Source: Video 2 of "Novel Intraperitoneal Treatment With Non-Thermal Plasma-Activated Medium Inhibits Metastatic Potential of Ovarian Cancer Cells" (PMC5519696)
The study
The authors expose serum-free RPMI-1640 medium to non-thermal argon plasma to make plasma-activated medium (PAM), dilute it to a range with little or no toxicity, and test how it affects the motility, invasion and adhesion of the human ovarian cancer line ES2, and its spread in mice.

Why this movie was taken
It belongs to a set of six real-time recordings (IncuCyte imaging system) of ES2 migration and invasion. Videos 4-6 form one group, so this one is probably from the migration group (Videos 1-3). The caption says only "Video 2"; whether these cells are untreated or PAM-treated, and at what dilution, is unsure. One panel, greyscale transmitted-light-type image of a cell layer with a cell-free wound. The blue is apparently a software overlay marking the wound area, not a fluorescent marker; the text available does not explain it. Printed clock runs from day 0, 0:00 to day 0, 12:00; 14 frames. Field 1.18 x 1.18 mm; scale bar 200 µm.

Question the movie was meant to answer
How do ES2 cells at and near the wound behave over 12 h under the condition filmed?

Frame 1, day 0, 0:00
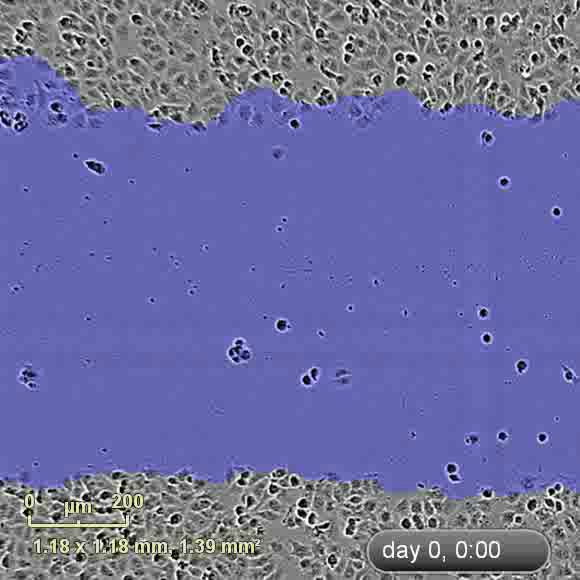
ES2 ovarian cancer cells form two crowded sheets facing each other across a cell-free wound roughly 750 µm wide. In adherent cells like these, loss of neighbours on one side normally lets Rac and Arp2/3-driven actin assembly push lamellipodia into the open space. Integrins anchor the new front and myosin contraction brings up the rear, while cells behind may follow or simply spread. Plasma-activated medium carries long-lived oxidants such as hydrogen peroxide and nitrite, which could disturb this adhesion and actin machinery at doses that spare viability. The recording tests how far the cells advance in 12 h, although whether these are treated or control cells is not known.

At time zero the cells have barely begun to respond, if at all. Flattened, polygonal or spindle-shaped cells pack both sheets, and the margins are abrupt, with few obvious long protrusions. Many round, bright-rimmed cells sit among them; these could be mitotic, loosely attached or dying, and one frame cannot separate those. Isolated round cells and a small cluster lie in the wound, probably left or dislodged by wounding. Some flat cells along the upper margin fall inside the overlay, so it only approximates the true cell edge.

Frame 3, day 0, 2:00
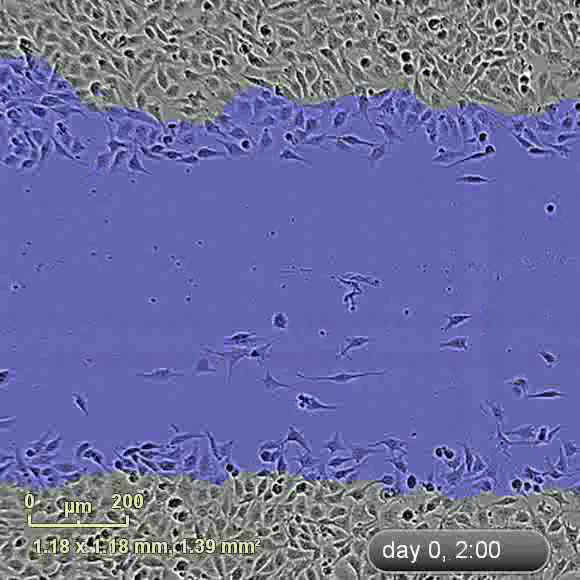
The ES2 cells have switched from a stationary edge to active invasion of the wound, and those inside it have re-spread. Both fronts move roughly 65-80 µm in two hours, too soon for proliferation to explain: scattered leaders go first, and the crowded upper edge follows mostly in the second hour. Spreading and crawling probably both contribute, driven by actin protrusion and new integrin adhesions. The fronts loosen into spindle and star-shaped cells with gaps between them, suggesting weakly coupled, mesenchymal-like migration rather than a cohesive sheet.

The stranded round cells were mostly alive: the small cluster opens into several flat cells by 1:00, and many singles extend processes, one spanning about 180 µm. Round cells also become fewer in the sheets, so many had probably rounded up during handling and then re-adhered, though some may have washed away. A branched, granular clump absent at 0:00 lies in mid-wound from 1:00, probably settled debris. Several elongated cells lie parallel to the wound, possibly guided by scratch tracks.

The overlay stays fixed while cells cross it, so it marks the original wound rather than the current edge.

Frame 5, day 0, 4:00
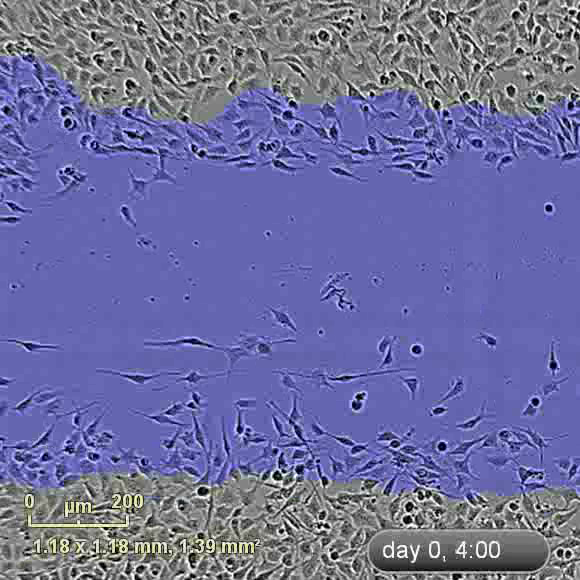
The two ES2 fronts now behave differently, so the matched pace of the first two hours has ended. The lower front gains roughly 50-60 µm, led by spindle cells pointing into the wound, some with long tails reaching back toward the sheet. Most of the upper front gains only about 10-30 µm, as its leading cells stretch and line up along the margin; only at one end do a few cells go well ahead.

Polarity direction probably explains the difference: actin protrusion moves a cell across the wound only when its axis faces that way. Scratch grooves or residual matrix could steer the upper cells sideways. Wound cells lie on similar lines, one over 200 µm long. Elongation and gaps behind the lower margin suggest that cells are leaving the sheet, with stretched tails hinting at slow rear release.

At least two wound cells that had been spread become round, possibly entering mitosis or losing adhesion.

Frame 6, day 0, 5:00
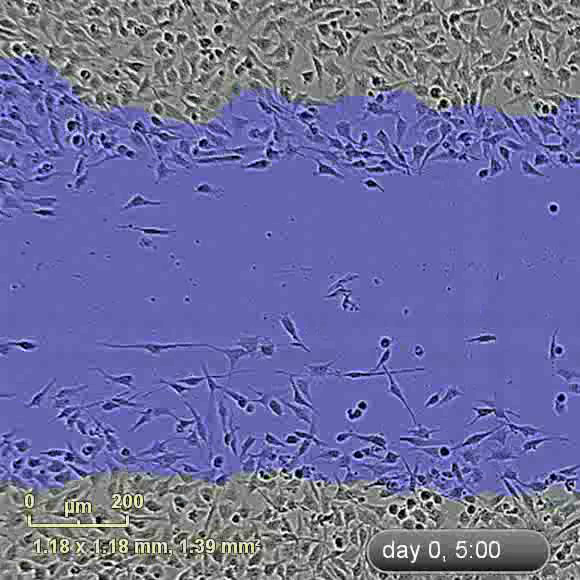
The lower ES2 front is now merging with the cells stranded in the wound, so the advancing margin is a mixture of emigrants and survivors, and its pace is hard to measure. The upper margin still gains little, but several of its cells turn their long axes into the wound, so their sideways alignment was not fixed. They may be re-polarising before crawling forward.

One long wound cell appears to slide about 80 µm along its line in the hour, which supports guidance by scratch tracks: fast motility along this axis does little to close the gap. Another, previously triangular, probably stretches into a spindle about 130 µm long lying across such a line, so the tracks do not steer every cell.

A flat wound cell rounds up, and bright-rimmed round cells become slightly more numerous. Mitotic rounding or adhesion loss could explain this; no division is resolved here. One round wound cell shrinks and loses contrast, possibly dying or detaching.

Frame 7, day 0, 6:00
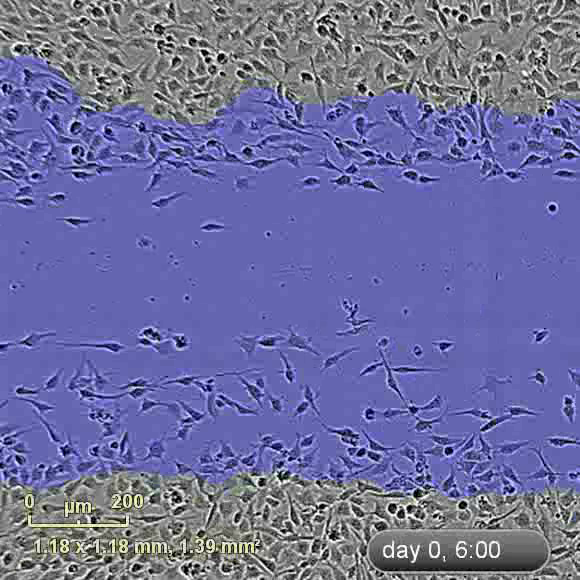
ES2 cells are still highly motile, but much of the movement runs along the wound rather than across it. Two long spindle cells beyond the lower front appear to slide roughly 80 and 100 µm in the hour, in opposite directions. If their lines are scratch tracks, these set an axis but not a direction. In one, the cell body advances along its long front process, as expected when adhesions hold that process while myosin pulls the rear forward.

The upper margin gains only about 10-20 µm. Its leaders again lie mostly parallel to it, so the inward turn noted at 5:00 did not become sustained advance there.

A trio of round cells near the lower front disperses, leaving one round cell beside flatter ones; re-spreading is likely, though detachment is possible. The flat cell that rounded at 5:00 is now smaller and paler without dividing, so it may be dying. Lobed bodies newly appear in the wound and sheets: possibly blebbing, dying cells, or loose cells settling from the medium. The branched mid-wound clump swings its strands round to the opposite side with no cell touching it, which fits loosely anchored debris rather than a crawling cell.

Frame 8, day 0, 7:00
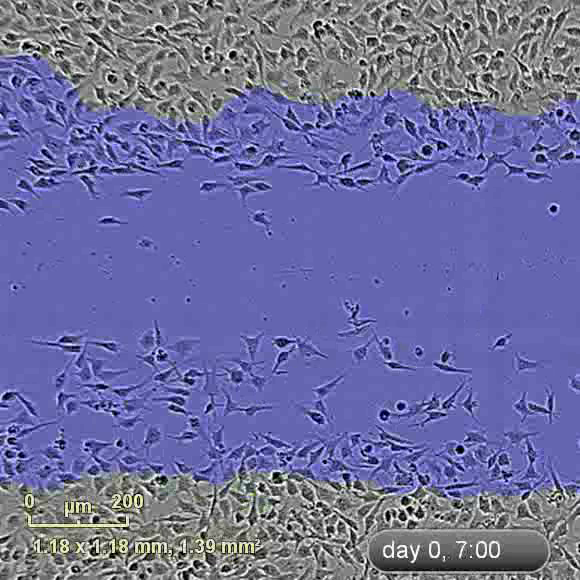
The ES2 cells keep moving and re-spreading, but the invaded zone fills in more than it extends. The upper margin gains roughly 0-25 µm, its leading cells still mostly parallel to the wound. The outermost lower cells stay near the same line, while spread cells crowd behind them on one side. A polarity axis set along scratch tracks would let cells crawl without closing the gap.

Beyond the upper margin, one spindle appears to slide about 70 µm along its track. Its neighbour probably travels about 100 µm and becomes broader, with a short process into the wound, so it may be re-polarising.

The lobed clumps near the lower front mostly give way to flat, star-shaped cells, which weakens the idea that they were all dying: loose or rounded cells re-adhering fits better, though division could contribute. An isolated round cell near the upper front hardly moves and remains unspread, perhaps because it lacks productive adhesion.

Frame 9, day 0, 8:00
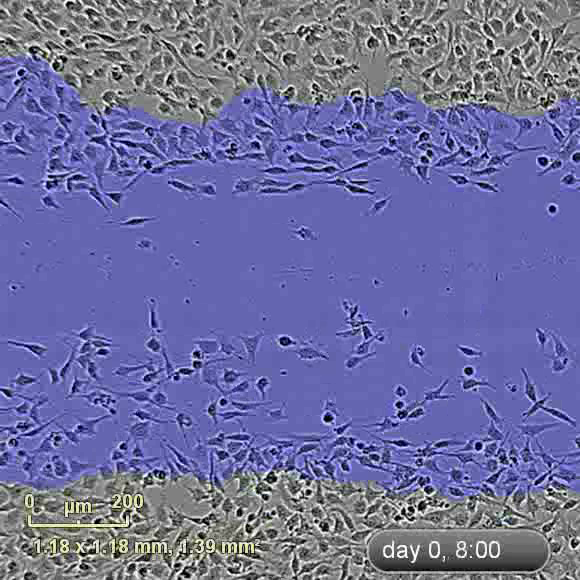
The ES2 cells keep crawling but gain little ground. Upper leaders remain strongly aligned with the wound in end-to-end spindle chains, and that margin shifts only about 0-20 µm. Part of the lower margin now shows a similar sideways alignment. A shared scratch axis, or cells following one another by contact, could produce this.

A few cells do move inward. Beyond the lower front, a cell that had a thin process across the wound probably brings its body up to where the tip had been, as in protrusion followed by myosin-driven rear advance. Other cells from the lower group reach the mid-wound clump and touch its strands. A spindle slides roughly 50 µm along its track, while another cell probably moves about 90 µm, mostly sideways.

Adhesion changes in both directions. The round cell that had shrunk at 5:00 probably spreads and grows a tail, although a neighbour arriving beside it is possible. One spindle that began rounding at 7:00 is now fully round, and two small round bodies appear side by side nearby; mitosis is possible, but no division can be followed. One lobed, granular clump persists, so death or debris remains likely there. The unspread round cell near the upper front again stays put.

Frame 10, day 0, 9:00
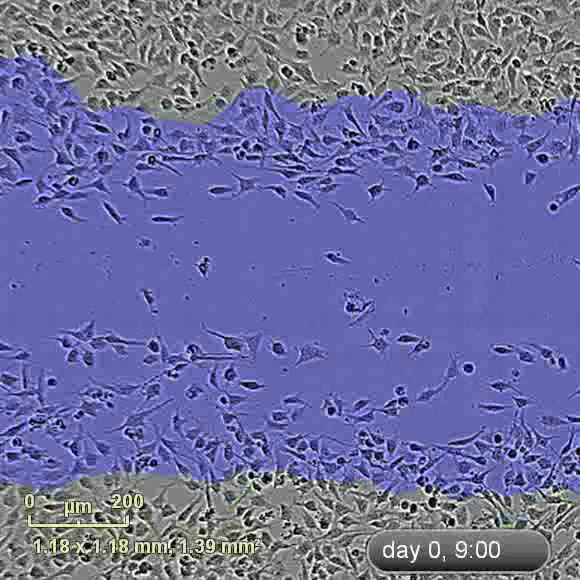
The upper ES2 leaders begin to loosen their sideways alignment, so the end-to-end chains seen at 8:00 were temporary associations. Several cells there are now star-shaped or oblique, with processes reaching into the wound, although the margin as a whole gains only about 0-10 µm. Weak cell-cell coupling and competing actin protrusions probably let individuals re-polarise; forming several fronts at once would slow net advance until one wins.

Guidance along tracks persists: the spindle ahead of this margin probably slides another 60 µm parallel to it. A compact wound cell probably crawls about 80 µm obliquely inward, showing that crossing is possible.

Near the lower front, a spindle broadens into a flat, multipolar cell without travelling far. The mid-wound clump is gathered into a compact mass that now holds a dark round body. The migrating cells that touched it at 8:00 lie beside it, so their traction may have pulled the loose strands together, and one cell may have lodged in it. A clumped body newly appears in the open wound, its origin unclear. The unspread round cell near the upper front still stays put, now touched by an elongated cell.

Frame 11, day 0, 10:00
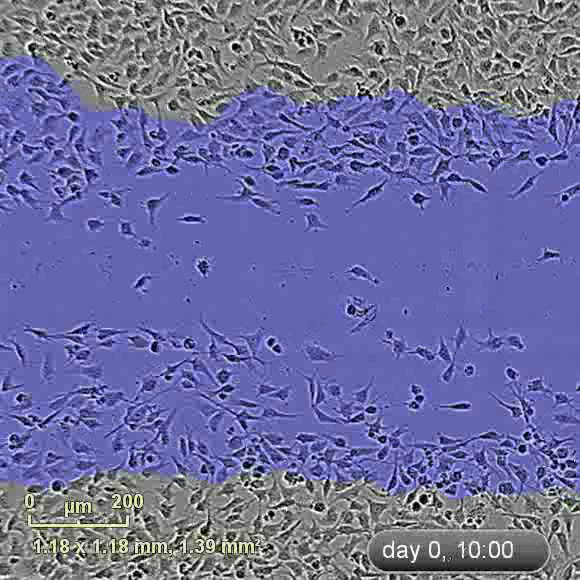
The first ES2 division that can be followed from its rounded parent appears. A spindle cell ahead of the lower front rounded up between 7:00 and 8:00, stayed round at 9:00, and is now two closely apposed round bodies, each a little under half the parent's area, as expected just after cytokinesis. A second cell arriving beside it is unlikely. Some of the rounding in earlier frames was therefore probably mitotic, although one event adds almost nothing to wound filling.

Migration remains individual. Ahead of the upper front, three former spindles probably travel about 40-55 µm: one stays on its track, while the other two move obliquely inward and become compact and angular. More leaders now point into the wound, supporting the re-polarisation seen at 9:00, yet the margin behind them gains little. The unspread round cell there finally moves, about 30 µm back toward the sheet beside the elongated cell that touched it, as if towed. Near the lower front, a linked pair of cells shifts about 50 µm inward, so weak contacts can persist during crawling.

Three neighbouring cells become more compact together, suggesting reduced adhesion. The mid-wound clump's thin lines stay fixed, so they are probably debris rather than protrusions.

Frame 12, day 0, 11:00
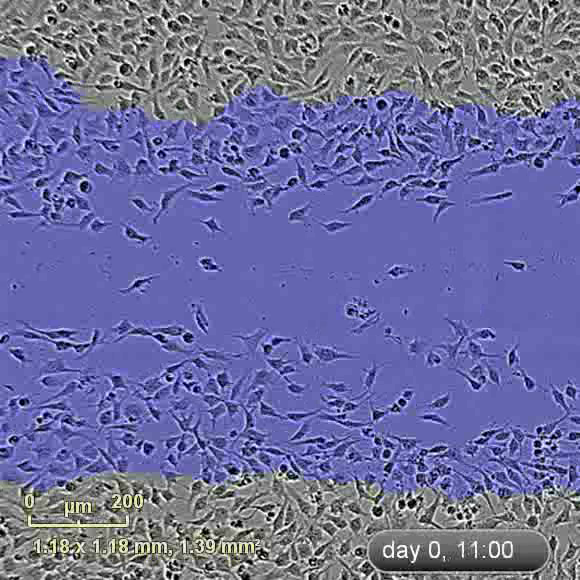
The ES2 cells keep invading as individuals, and the open strip persists because many leave their fronts singly or crawl sideways. At the lower front, a cell that had a long process across the wound now has its body where the tip was, about 60 µm ahead and clear of its neighbours; it looks double, so a second cell may lie alongside. Protrusion, rear retraction and weak cell-cell adhesion would explain this. Two mid-wound cells probably move about 70-80 µm in opposite directions along the wound, and part of the lower margin forms end-to-end chains. The upper margin gains only about 10-25 µm, and the round cell beside it is drawn roughly another 30 µm toward the sheet with its elongated neighbour.

The paired round bodies draw apart, from about 17 to 28 µm between centres, and one elongates while the other stays round. This fits daughters beginning to re-spread at different rates. A lobed wound body begins to flatten, so it was probably a live, rounded cell. In the mid-wound clump, the dark round body breaks into smaller granules, possibly a blebbing, dying cell among debris. The three rounded neighbours probably drift slightly but do not re-spread.

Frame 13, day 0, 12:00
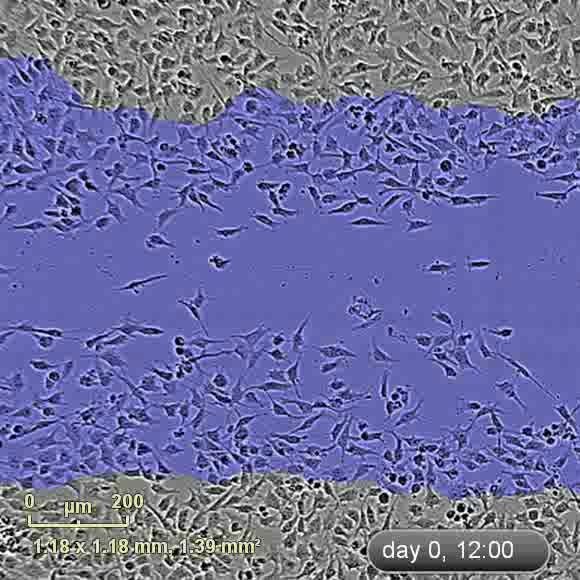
At 12 h the ES2 cells are still motile but have not closed the wound. An uneven strip, mostly about 180-450 µm wide and typically near 270 µm, remains between the main fronts, so active crawling has not become full closure. Two mid-wound cells move about 70-90 µm toward each other on one line, further support for track guidance. Another spindle lengthens from about 80 to 105 µm with its body nearly still, so protrusion runs ahead of traction and rear release.

The body that led the lower front at 11:00, already double in outline, opens into a V, gains perhaps 30 µm and trails a process backward. These could be daughters or neighbours separating.

The granular mid-wound clump looks paler and more open but keeps its outline and releases no spread cell, so debris with perhaps a dying cell remains the better reading. The lobed body that seemed to flatten at 11:00 is compact again, so its viability is unsure. The three rounded neighbours give way to a larger round-cell clump; aggregation, division or blebbing could explain it. Without the matched control, PAM's effect cannot be judged.

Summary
ES2 ovarian cancer cells invade a wound roughly 750 µm wide as loosely coupled individuals. Actin-driven protrusion, integrin adhesion and myosin-driven rear retraction probably power this, though no molecule is labelled. At 0:00 the margins are abrupt and many cells are round. By 2:00 both fronts have moved about 65-80 µm, and cells stranded in the wound have mostly re-spread, some as long spindles. From 4:00 the fronts differ: the lower one merges with the stranded cells by 5:00, while many upper leaders lie parallel to the wound and that margin gains only about 10 µm per hour. Between 6:00 and 8:00 individuals still slide 50-100 µm per hour, mostly along the wound, so motility is not matched by closure. From 9:00 some upper leaders re-polarise inward. One well-supported division appears at 10:00, its parent round since 8:00, too little to explain filling. At 12:00 an uneven strip of mostly 180-450 µm remains, with cells scattered inside it.

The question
The movie answers partly. It clearly shows that ES2 cells under this condition stay motile for 12 h, leave their fronts singly, and narrow the wound without closing it (compare 0:00, 5:00 and 12:00). Cells and their processes cover about 12% of the original wound area at the start, 42% at 5:00 and 61% at 12:00. Advance is fastest in the first two hours and filling slowest around 5:00-7:00 while individual crawling continues, probably in large part because movement turns sideways. Cells also re-attach and spread, so adhesion is not abolished. In the companion recordings of the same kind, Video 1 reaches about 95% coverage by 12:00 and Video 3 about 50%, so this well is intermediate. A graded PAM effect would fit that order, but the treatments are not stated and each is a single field with a different starting layer, so PAM's effect cannot be concluded. Stranded cells also make the lower front's advance hard to measure.

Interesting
First, stranded round cells re-spread and seed the wound, so apparent closure includes survivors as well as migrants. I am confident of re-spreading, less so of its share. Labelling nuclei and tracking each cell from time zero, or comparing washed scratches with removable-barrier gaps, would measure it.

Second, many cells elongate and slide along the wound axis in either direction, which could mean contact guidance by scratch grooves or matrix residue; scratching is known to damage the matrix (PMC12731330). Upper leaders are aligned already by 2:00, most strongly at 6:00, and more than in Videos 1 and 3, which suggests a property of this scratch or condition rather than of ES2 cells in general. Its cause is only moderately supported. Scratching at different angles, imaging the matrix, or using barrier gaps would test it.

Third, round or granular bodies have different fates. One rounded cell divides, several flatten, another shrinks without re-spreading, and one stays unspread for 9 h before moving beside a neighbour as if towed. The mid-wound clump swings and is gathered up passively, so it is probably debris. A larger round-cell clump near the lower front at 12:00 is unresolved, and rounding alone does not show death. Imaging a chromatin marker with a caspase-3/7 reporter and a membrane-integrity dye, in control and PAM-treated wells, would separate these.

